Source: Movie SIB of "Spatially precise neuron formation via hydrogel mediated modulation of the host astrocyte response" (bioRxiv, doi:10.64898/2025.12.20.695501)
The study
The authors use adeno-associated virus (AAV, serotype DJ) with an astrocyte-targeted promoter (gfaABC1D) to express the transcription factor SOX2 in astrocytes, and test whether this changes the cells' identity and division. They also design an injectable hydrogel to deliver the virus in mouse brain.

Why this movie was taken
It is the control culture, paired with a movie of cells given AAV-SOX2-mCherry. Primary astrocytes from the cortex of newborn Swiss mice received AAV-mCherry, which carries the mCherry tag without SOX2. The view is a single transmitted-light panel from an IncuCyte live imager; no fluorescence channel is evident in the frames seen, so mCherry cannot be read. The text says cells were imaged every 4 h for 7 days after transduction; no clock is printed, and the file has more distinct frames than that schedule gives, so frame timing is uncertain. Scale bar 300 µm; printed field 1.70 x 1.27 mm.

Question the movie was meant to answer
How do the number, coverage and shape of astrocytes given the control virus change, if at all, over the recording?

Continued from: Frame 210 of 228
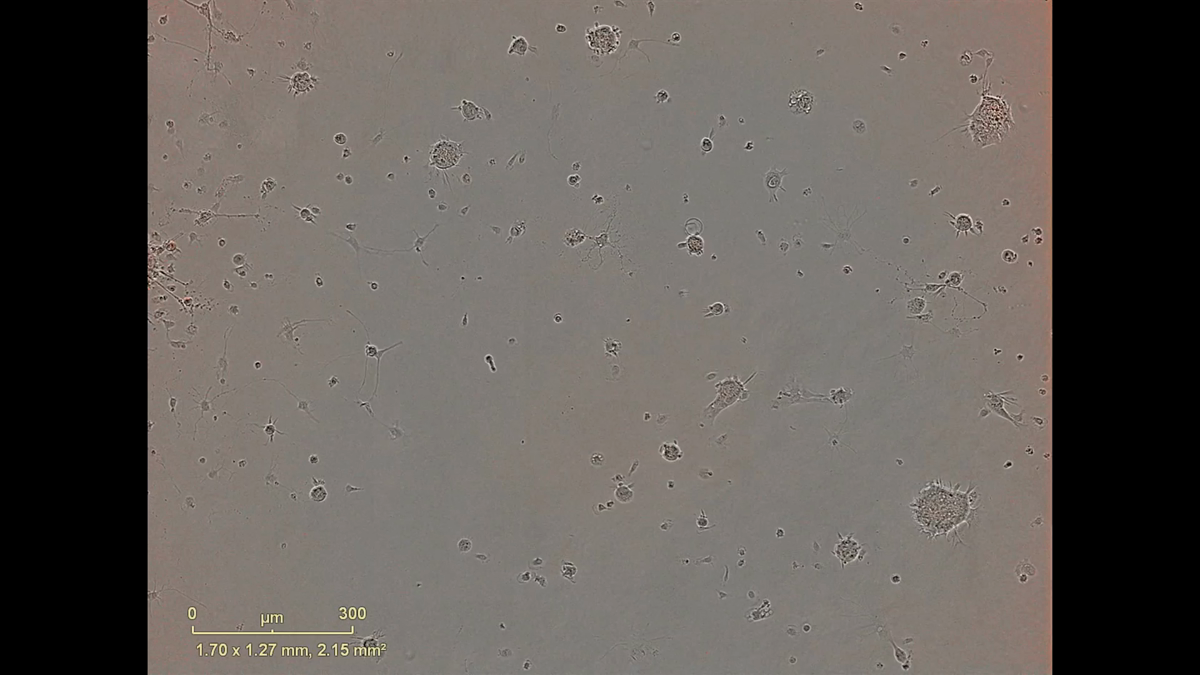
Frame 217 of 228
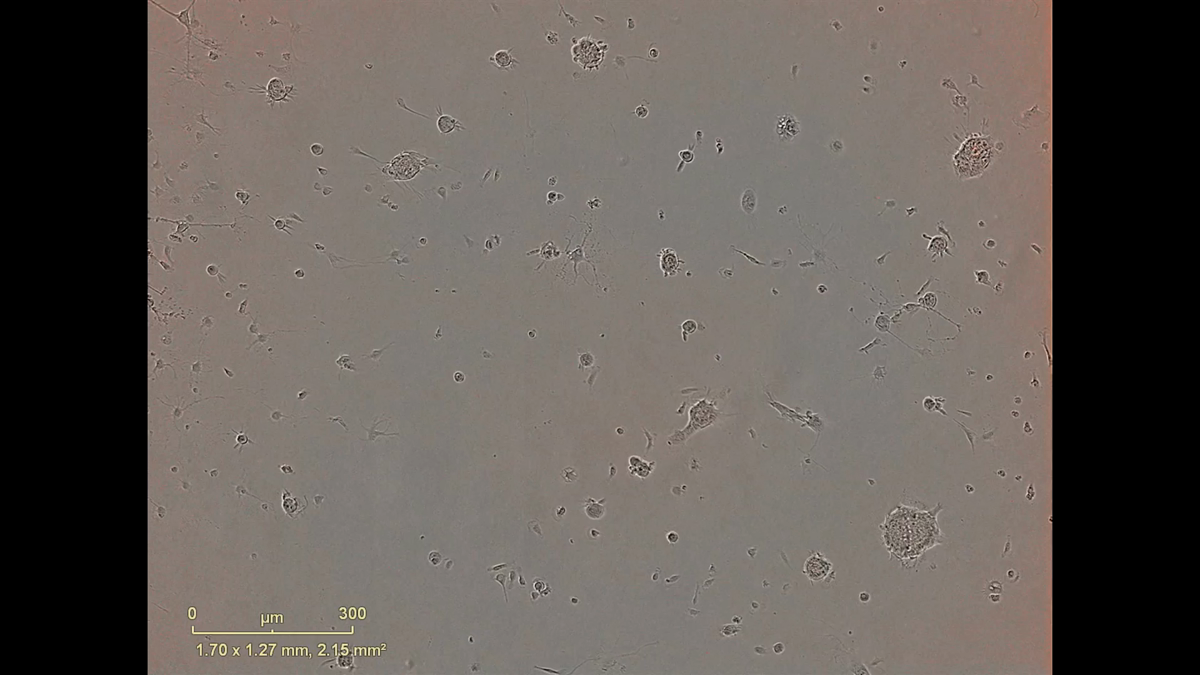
Two uncertain events from the previous acquisition now favour reversible shape change over division or death in this control culture. The two-lobed candidate pair is again a single round body at its expected place by the next acquisition, so elongation or a passing contact is more likely than division. The cell with the translucent sphere loses it in the same step and persists as an intact, short-spiked body. The bleb was probably reabsorbed or shed, though survival is not guaranteed.

Over these two steps, probably about 8 h, adhesion and contraction still trade places. A formerly spiky ball flattens, then draws out into a spindle with long processes, probably re-anchoring. Beside the merged mass, the spread cell and its compact neighbour, long joined by strands, draw together into one ragged spindle, probably pulled by tension in those strands. The spindle cell that had joined a rounded neighbour parts from it, and the rounded cell loses its long processes progressively, ending compact. A clump with parallel processes rounds up late, leaving a separate spindle where it lay. The largest aggregate loses its long spikes early. The fine paired processes between the triangular cell and its branched neighbour persist, so this contact has lasted about 16 h. Coverage remains sparse, without clear net growth.

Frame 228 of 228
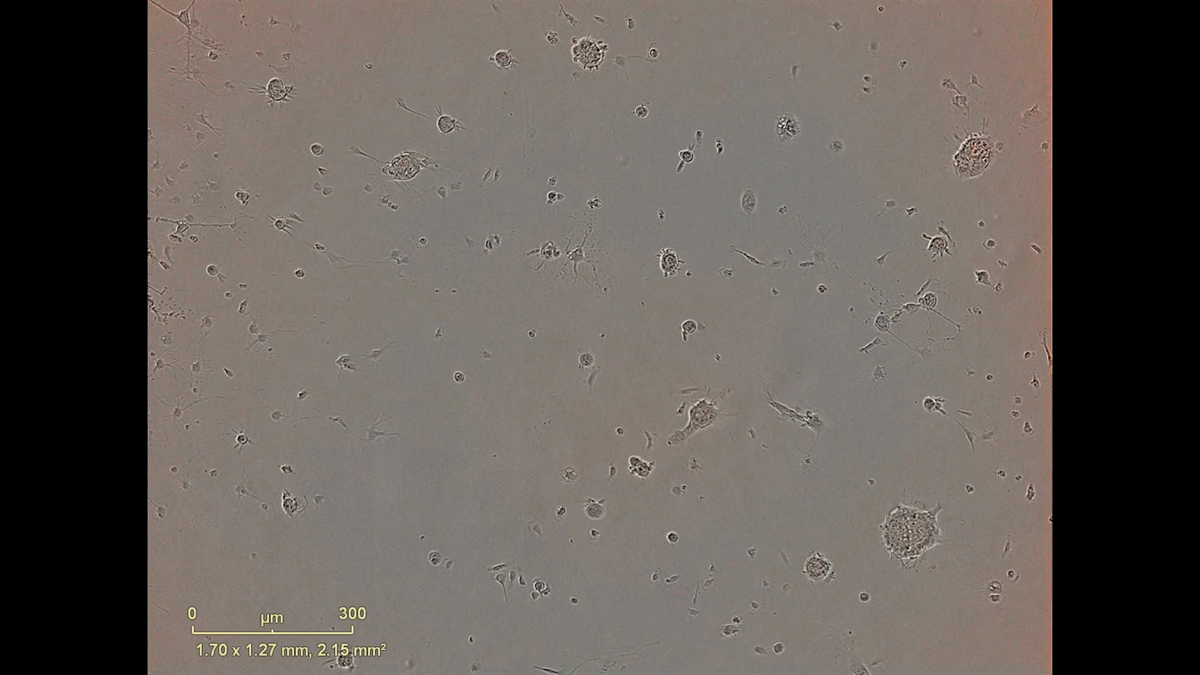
The control culture did not visibly change over this interval. Even the finest processes hold their course, including the radial crown, the paired link between the triangular cell and its branched neighbour, and the spindle drawn from the former ball. An image renewal was due about midway and none appeared, so the last acquisition was probably held or duplicated to the end. The stillness is not evidence of quiescence or death.

Over 36 steps, probably about six days, these control cells repeatedly spread, retracted, migrated and clumped without filling the substrate. Coverage stayed low, separate bodies thinned by roughly 15% in the part of the field that could be followed from the second to the sixth day, and the small cells became rounder and less mobile. One bridged pair, soon after frame 119, is a good division candidate, but none is secure. Mitosis typically takes about an hour, so 4 h sampling could miss it; rare division outweighed by loss remains possible. Low density and weak attachment probably limited growth. Without an untreated culture, AAV exposure cannot be excluded as a contributor, and comparison with SOX2 should allow for the handling disturbances and for the much denser start of that culture.

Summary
Primary cortical glia keep their shape through a balance of substrate adhesion and protrusion against actomyosin contraction and cell-cell cohesion. In this control the balance kept shifting without filling the dish, while the small cells slowly thinned out and moved less. Times assume one image per six frames, about 4 h apart.

Many small cells rounded at frame 7 (4 h), when the field shifted, and some re-spread by frame 13 (8 h). By frame 60 (36 h) the largest aggregate was anchoring with a flat flank and long processes. By frame 89 (56 h) it had withdrawn them and moved about 100 µm. Two clumps merged by frame 119 (76 h). At frame 121 (80 h) a round cell was replaced by two bodies joined by a thin bridge. Several clumps spread by frame 149 (96 h), and most contracted again by frame 179 (116 h). Rounding with a field shift recurred by frame 189 (124 h), and only a minority of cells had re-spread at frame 193 (128 h). A two-lobed body at frame 205 (136 h) was single again at the next acquisition (140 h).

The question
Largely answered for coverage, partly for number and shape. Coverage stays low throughout, with no net growth: textured area is about 14% at the start and 15% at the end, allowing for changes in field and focus. In the 1.57 mm² that stays in view from frame 13 to frame 186, separate bodies fall from about 196 to about 167, roughly 15%. Clump merging accounts for a little of this; loss of small cells probably accounts for most.

Large clumps change shape repeatedly and reversibly (frames 60-89, 149-179). Small cells do show a trend: fewer are elongated or thinly spread late on, and the share staying within 10 µm from one acquisition to the next rises from about 35% to 60%.

Division is not settled. The bridged pair at frame 121 is the best candidate, and 4 h sampling could miss others. Astrocyte identity cannot be read. The companion SOX2 movie shows a fluorescence signal that grows strongly; here only a dense mass at the field edge (frames 189-205) is clearly above background, so transduction of the single cells is unproven. Without an untreated culture an AAV effect cannot be excluded. The SOX2 field also starts far denser (textured area about 54%), so its filling cannot be credited to SOX2 from these two movies alone.

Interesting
1. Neuron-like shapes occur without SOX2. Branched cells with long, sometimes beaded processes (frames 149, 189, 199) could be neurons, precursors, other glia or degenerating cells. I am confident of the shapes and unsure of identity. In mouse brain, AAV carrying a neurogenic factor labelled pre-existing neurons that looked like converted astrocytes [PMC11394536], so shape alone is weak evidence of reprogramming. Test: stain for GFAP, βIII-tubulin, OLIG2 and IBA1, with astrocyte lineage tracing.

2. Small cells rounded during two field shifts (frames 7, 189). Outlines sharpened in the companion culture at the same acquisitions, and in both at frame 199, so part is optical or shared handling, but lost tails and flat margins at frame 189 are real. Confidence is moderate. The control turned 7 and 13 degrees while the companion hardly turned, so each dish or coverslip may move on its own. Test: separate cooling, medium change and reseating on laminin-coated and uncoated plastic.

3. Migration waned as cells were lost. Firmer attachment, spent medium or accumulating dead cells could each do this. The trend is fairly certain, its cause is not. Test: add a viability dye, and plate the control at the density of the SOX2 culture.

4. The largest aggregate moved past its neighbours, about 100 µm by frame 89, then more slowly, pausing by frame 189. The movement is certain; whether it crawled or was displaced is not. Test: image every 10 minutes, with and without a myosin inhibitor, and label the rim cells.

